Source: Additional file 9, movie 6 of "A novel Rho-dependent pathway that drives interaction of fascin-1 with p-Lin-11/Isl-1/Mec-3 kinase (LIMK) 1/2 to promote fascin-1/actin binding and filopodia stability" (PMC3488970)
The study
The authors use cultured mouse myoblasts and human SW480 colon carcinoma cells to ask whether Rho signalling, through Rho kinases and the LIM kinases LIMK1 and LIMK2, affects the actin-bundling protein fascin-1 and cell protrusions.

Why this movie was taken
It is one of a set of live confocal movies comparing SW480 cells on laminin that express GFP alone, normal GFP-LIMK1 or a mutant GFP-LIMK1, each with RFP-tagged fascin-1. This cell expresses GFP-LIMK1-T508A, which lacks the threonine that Rho kinases phosphorylate to activate LIMK1. Left: merged view, GFP-LIMK1-T508A in green and RFP-fascin-1 (marks filopodia) in magenta. Right: enlargements of the boxed 15 × 15 µm region in greyscale, GFP above and RFP below. One image every 2 s; the printed clock (min:s) runs from 00:00 to 02:22. No scale bar.

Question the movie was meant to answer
How do filopodia behave over about two minutes in a cell expressing this LIMK1 mutant, and where are the two tagged proteins?

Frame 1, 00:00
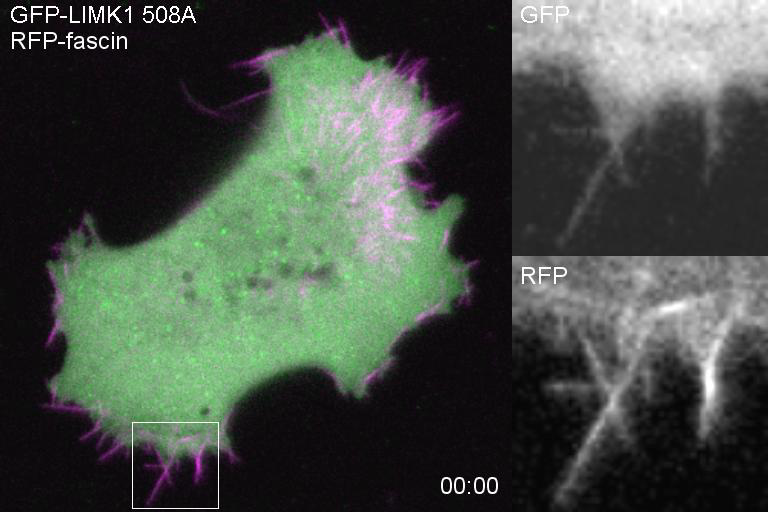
This SW480 carcinoma cell, spread on laminin, builds filopodia: thin protrusions cored by parallel actin filaments that fascin-1 cross-links into a stiff bundle. In general, a filopodium lengthens when actin assembly at its tip outpaces rearward flow and disassembly, and fascin exchanges on and off the bundle. LIM kinases normally tip this balance by phosphorylating cofilin and so restraining its filament severing. Rho kinases activate LIMK1 at threonine 508, which this mutant lacks, so the movie probes how filopodia behave when the expressed LIMK1 cannot be switched on this way; the cell's own LIMKs are probably still present.

At the start, the cell already has many filopodia. RFP-fascin marks them along the convex, lobed margins, while the concave edges, probably under tension, are mostly bare. Fascin also labels dense bundles within the cell outline at one lobe, on the upper or lower surface. In the boxed region, a shaft reaches roughly 7 µm beyond the edge and crosses a thinner one; several bundles are rooted inside the cytoplasm, and another lies along the margin. GFP-LIMK1-T508A is mainly diffuse in the cytoplasm with small puncta. It enters the shafts only weakly, without fascin's strong enrichment, so it may simply fill them as cytosol.

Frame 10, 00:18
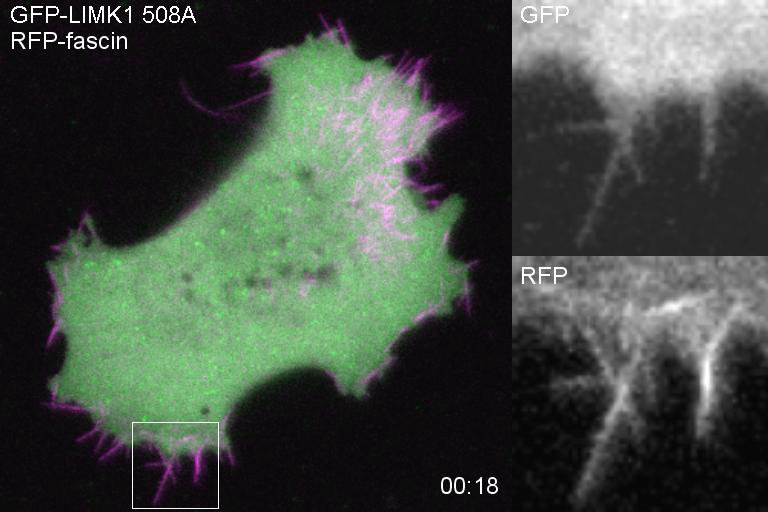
The boxed long filopodium sweeps sideways while keeping roughly the same length. Its tip moves steadily about 1.1 µm toward the neighbouring fascin-rich filopodium in 18 s, and the shaft stays straight, as expected of actin filaments held together by fascin. A tip that travels this freely is probably not firmly anchored to laminin. Because the motion keeps one direction and the inner shaft shifts too, I suspect that actin flow or myosin pulling moves the rooted end; twisting of the actin core, which makes filopodia sweep in other cells (PMC8960877), or drift of a loosely attached shaft could contribute. Actin gain and loss along the bundle must be nearly balanced.

The neighbouring filopodium barely moves, so it may be better anchored. The dense fascin bundles at the distant lobe hold their arrangement, but in the notch beside that lobe another filopodium lengthens by roughly 1.7 µm, about 0.1 µm/s, so assembly clearly exceeds loss there. GFP-LIMK1-T508A still enters the moving shaft faintly, without tip enrichment, which fits passive filling. One cell cannot tie this sweep to the mutant.

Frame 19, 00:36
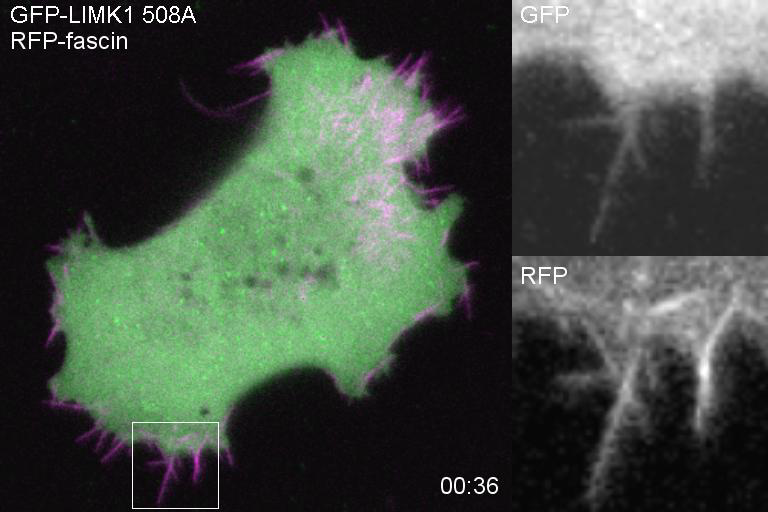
The long filopodium keeps sweeping toward its neighbour but more slowly: its tip covers about 0.7 µm in these 18 s, against 1.1 µm before. Its length hardly changes, so actin gain and loss along the bundle remain close to balanced. The part nearest the cell shifts the same way by a smaller amount, so the bundle both pivots and is carried sideways. That fits actin flow or myosin pulling on the root, though passive swinging of a loosely held shaft is not excluded. The slowing could mean weaker pulling or more drag on the shaft.

The neighbour's tip nearly stays put, and its fascin-rich shaft bends near the cell margin, where its root leans away. A tip held on laminin while the root is pulled would give this shape, but I see no direct sign of force. The marginal bundle persists. Beside the distant lobe, the notch filopodium grows by a further 1.2 µm or so, and short fascin spikes reach into the notch from the lobe's own edge. GFP-LIMK1-T508A remains faint in shafts, without tip enrichment.

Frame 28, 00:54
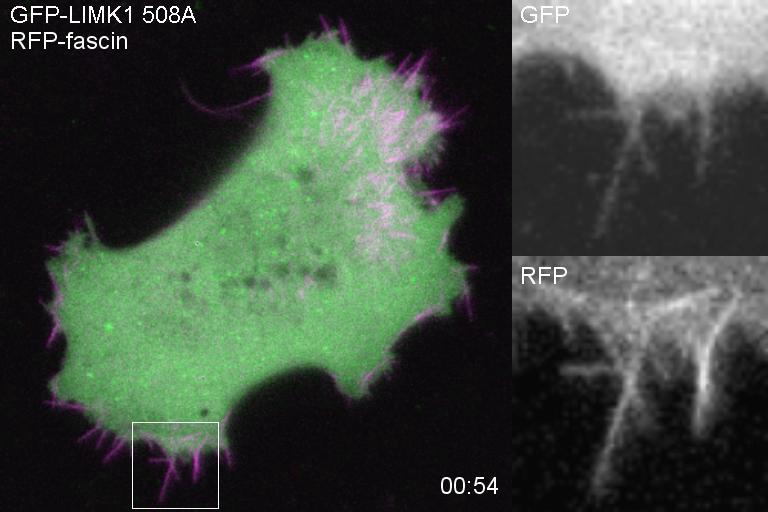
The cell edge between the two boxed filopodia is now pushing outward while the long filopodium's sweep nearly stops. A thin, uneven fringe of cytoplasm, visible with GFP-LIMK1-T508A and more faintly with fascin, fills in by up to about 1 µm between the shaft bases, mostly in the last few seconds. A short fascin-labelled spike, present beside the long filopodium since the start, swings toward the neighbour and now lies within this fringe. Branched actin assembly could drive such a veil, with bundles as struts, but actin itself is not labelled.

The long filopodium's tip moves only about 0.4 µm further sideways and ends about 0.5 µm nearer the cell. The thin side process that joins its shaft shifts cellward by about the same distance, so rearward flow, no longer matched by tip assembly, may be drawing the bundle in. Its neighbour almost keeps its tip position and its bent base, still consistent with anchorage.

At the distant lobe, the cell starts to spread a ribbed fringe of cytoplasm into the notch, where the earlier filopodium has nearly stopped growing. GFP-LIMK1-T508A shows no shaft or tip enrichment.

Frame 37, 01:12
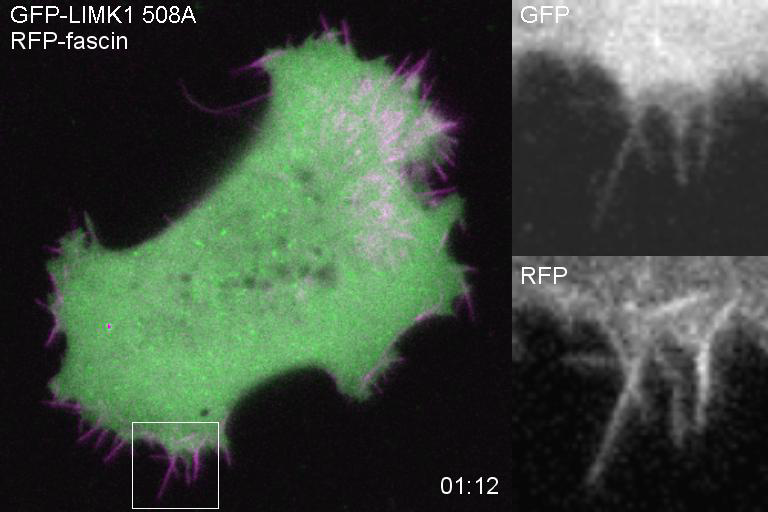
The cell has sent out a new filopodium between the two older ones. It did not arise from the fringe alone: the short fascin spike that had swung into the fringe lengthens into its shaft. The tip advances about 3.5 µm in 18 s, roughly 0.2 µm/s, and draws level with the anchored neighbour's tip or just past it. Actin assembly at the tip must far outpace rearward flow here. As the shaft emerges, the fringe on the long filopodium's side draws back to a clear gap, so the veil was brief; it may have supplied membrane and further filaments to a bundle that already existed.

Fascin is present along the curved young shaft but weaker than in the neighbour, so it may hold fewer filaments or cross-linking may be incomplete. GFP-LIMK1-T508A is relatively prominent in it, which could simply reflect more cytoplasm in a wider shaft.

The long filopodium has stopped sweeping toward its neighbour, and its tip draws another 0.5 µm toward the cell. The joined side process keeps pace, about 0.03 µm/s, which again fits rearward flow. The thin crossing filopodium's outer stub is still present. At the distant lobe, the ribbed fringe widens, and the small lobe across the nearby concave margin starts to grow short fascin spikes.

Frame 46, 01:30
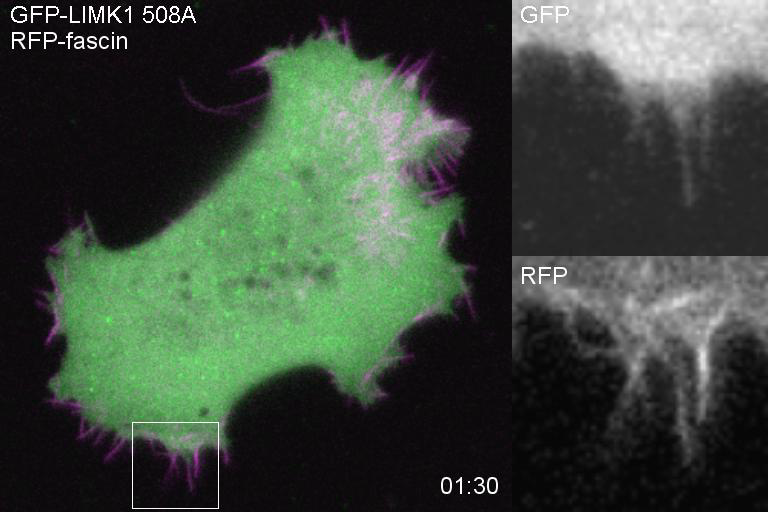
The new filopodium keeps growing, but its tip now advances only about 1.2 µm in 18 s, roughly 0.07 µm/s against 0.2 before, so actin assembly exceeds rearward flow and disassembly by less. The tip passes its neighbour's, and the shaft narrows and straightens with fascin along it, which fits filaments being drawn into a tighter bundle. The neighbour's tip draws back slightly, by about 0.4 µm.

The long filopodium remains sharp until about 01:24, its tip creeping another 0.3 µm toward the cell, so the slow shortening since 00:36 continues. Within about 4 s, its outer half then dims and blurs in both fascin and GFP-LIMK1-T508A, while the shaft nearer the cell becomes about twice as broad. Retraction would have to run near 1 µm/s, unusually fast for filopodia, so the weakly anchored shaft more likely lifted out of the focal plane.

At the distant lobe, the cell extends its fascin-ribbed sheet by a further 2 to 3 µm, probably by branched actin assembly between bundles, and ribs now reach across the notch toward the filopodium there. The small lobe across the concave margin also spreads and lengthens its first filopodia. GFP-LIMK1-T508A still shows no tip enrichment.

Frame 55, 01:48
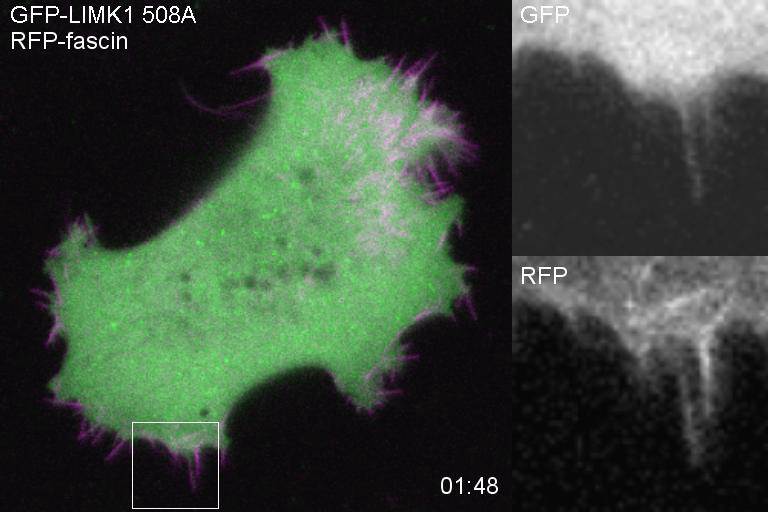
The cell now loses the long filopodium almost entirely while its two neighbours persist. Its remaining visible shaft, already blurred, fades toward the base, mostly by about 01:40, leaving a fascin-containing nub, and the fringe of GFP-LIMK1-T508A-filled cytoplasm around its root draws back too. Withdrawal of the root and cytoplasm fits rearward flow and disassembly exceeding tip assembly. Because the shaft broadened as it dimmed instead of shortening with a sharp tip, lifting out of focus can still explain much of the loss. A fainter looped process beside it also disappears.

The newer filopodium has stopped growing. Its length is nearly constant, so actin assembly and loss are now about balanced, and its tip shifts about 0.8 µm sideways, suggesting weak anchorage. The older neighbour stays the brightest in fascin and moves less.

The clearest new assembly is at the small lobe across the concave margin: a ruffled fringe spreads there and carries several separate filopodia, the longest reaching nearly 3 µm beyond it. At the distant lobe, the sheet stops widening, its edge becomes less continuous, and fascin ribs project beyond it. GFP-LIMK1-T508A still lacks tip enrichment.

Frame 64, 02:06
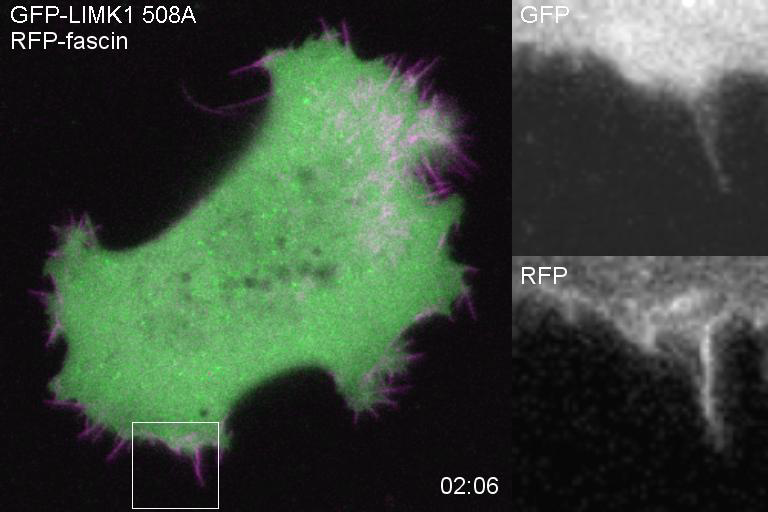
The newer filopodium now swings against its older neighbour, and by about 02:04 the two appear as one shaft. Its tip travels roughly 1.5 µm sideways and its base about half as far, so it pivots while its root shifts, as the lost long filopodium once did. Lateral flow of actin at the roots could drive this. Fascin might then cross-link the two bundles into one, but they may merely overlap or cross: GFP-LIMK1-T508A follows an oblique path, that of the newer shaft, while the fascin signal is strongest along the older one.

The older filopodium hardly shifts, consistent with firmer anchorage, while its bent root straightens, perhaps because pulling there has eased. The newer tip holds its length until about 02:00, then ends nearly 1 µm closer to the cell, so loss may now slightly exceed assembly, although tilting could contribute.

The long filopodium's nub draws back into a margin that is itself receding. By contrast, the cell keeps adding filopodia at the small lobe across the concave margin and begins to do so at the corner farther round from the box. At the distant lobe, the cytoplasmic veil withdraws and fascin ribs stay out. GFP-LIMK1-T508A remains weak along the shaft, without clear tip enrichment.

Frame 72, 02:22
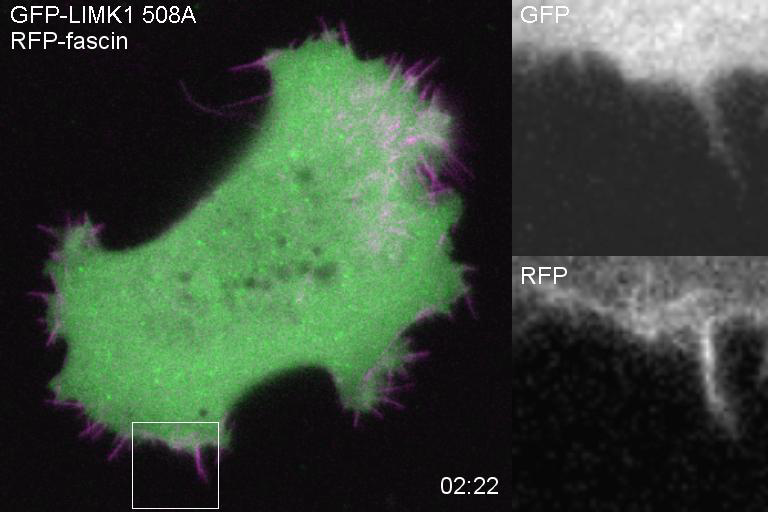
The cell keeps the joined-looking filopodia to the end, and their outer part now bends onward in the direction of the earlier sweep. The tip moves about 1 to 1.5 µm sideways by 02:14 and then nearly stops, while the root and inner shaft stay almost in place. Length along the curve changes little, so the tip's closer approach to the margin is mostly bending. That softens the earlier suggestion of net actin loss. The weaker fascin signal in the outer part suggests fewer bundled filaments, which would bend more easily; alternatively, the newer shaft's end protrudes beyond where it crosses the older one. The fascin and GFP-LIMK1-T508A signals now follow more similar paths, which fits closer alignment but cannot prove cross-linking.

The lost filopodium's nub flattens into the margin, and no replacement grows there. The cell has instead moved its filopodial assembly elsewhere: the small lobe across the concave margin ends with a fan of at least six, and the corner farther round from the box carries several more. GFP-LIMK1-T508A stays cytoplasmic and faint in shafts. This cell therefore still extends, sweeps and loses filopodia; whether the mutant alters their dynamics needs the comparison cells.

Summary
This SW480 cell builds filopodia around actin bundles cross-linked by fascin. Their length reflects tip assembly against rearward flow and disassembly, while adhesion and forces at the root probably shape their movement. In the boxed region, a roughly 7 µm filopodium sweeps toward its neighbour from 00:00 to about 00:54, while the neighbour's tip moves little, as if anchored. From 00:36 to 01:24 the long filopodium's tip also creeps about 1.2 µm toward the cell, and a process joined to its shaft moves at a similar pace, about 0.03 µm/s, as rearward flow would predict. A cytoplasmic fringe fills in between the two by 00:54; a short fascin spike present from the start swings into it and lengthens into a new filopodium by 01:12, at about 0.2 µm/s, then 0.07 µm/s to 01:30, before stalling by 01:48. The long filopodium is lost from view between about 01:24 and 01:48; blurring as it dims points to lifting out of focus, with retraction of its root. The newer filopodium swings against the anchored one by about 02:04, and the two end as one bent shaft. Meanwhile, the distant lobe spreads a fascin-ribbed sheet from about 00:40 to 01:36, then withdraws its veil, and from about 01:10 the small lobe across the concave margin grows a fan of at least six filopodia. The smooth concave margins stay mostly bare.

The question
Largely answered for this cell. Filopodia remain dynamic: they sweep (00:00 to 00:36), form (01:12, and at other lobes to 02:22), disappear (01:48) and join or overlap (02:22), while one keeps its tip within about 0.7 µm until another meets it. RFP-fascin runs along shafts, labels bundles within the cell outline and also gives a diffuse cytoplasmic signal. GFP-LIMK1-T508A is mainly diffuse in the cytoplasm with small puncta; it enters shafts at roughly 15% of its cytoplasmic signal, without clear tip enrichment. GFP alone and normal GFP-LIMK1 also fill shafts faintly, roughly 10% in their movies, so passive filling is enough to explain it. In those movies, fascin-marked protrusions overlap with their own positions a minute later by about 0.2 for GFP alone, 0.3 here and 0.6 with normal LIMK1, where filopodia look steadier. With one field each, differing in brightness and cell number, this suggests but cannot show that the mutant lacks a stabilising effect of normal LIMK1. Counts and lifetimes from many cells are needed.

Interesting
1. The newer filopodium swings onto its anchored neighbour (01:48 to 02:22). Lateral actin flow may bring bundles together for fascin to merge; lateral filopodia collide and fuse in other cells (PMC2910478). Sweeping and contact are clear; merging is uncertain. Super-resolution actin imaging, with or without a bundling-deficient fascin, would test it.

2. Filopodial assembly shifts around the cell: the boxed margin recedes and loses a filopodium while other lobes build new ones, and the distant lobe's sheet advances and withdraws over dense internal fascin bundles. The timing is clear; a shared cause, such as competition for actin or local Rac and Rho signalling, is a guess. Activity biosensors with longer recordings would test it.

3. A long, curved fascin-labelled process beside a concave margin keeps its shape throughout, with little visible GFP, while other protrusions turn over. It may be a retraction fibre attached to laminin and still holding bundled actin. I am moderately sure it is stable, but its identity is a guess. Earlier imaging of its formation, integrin labelling and fascin FRAP would help.

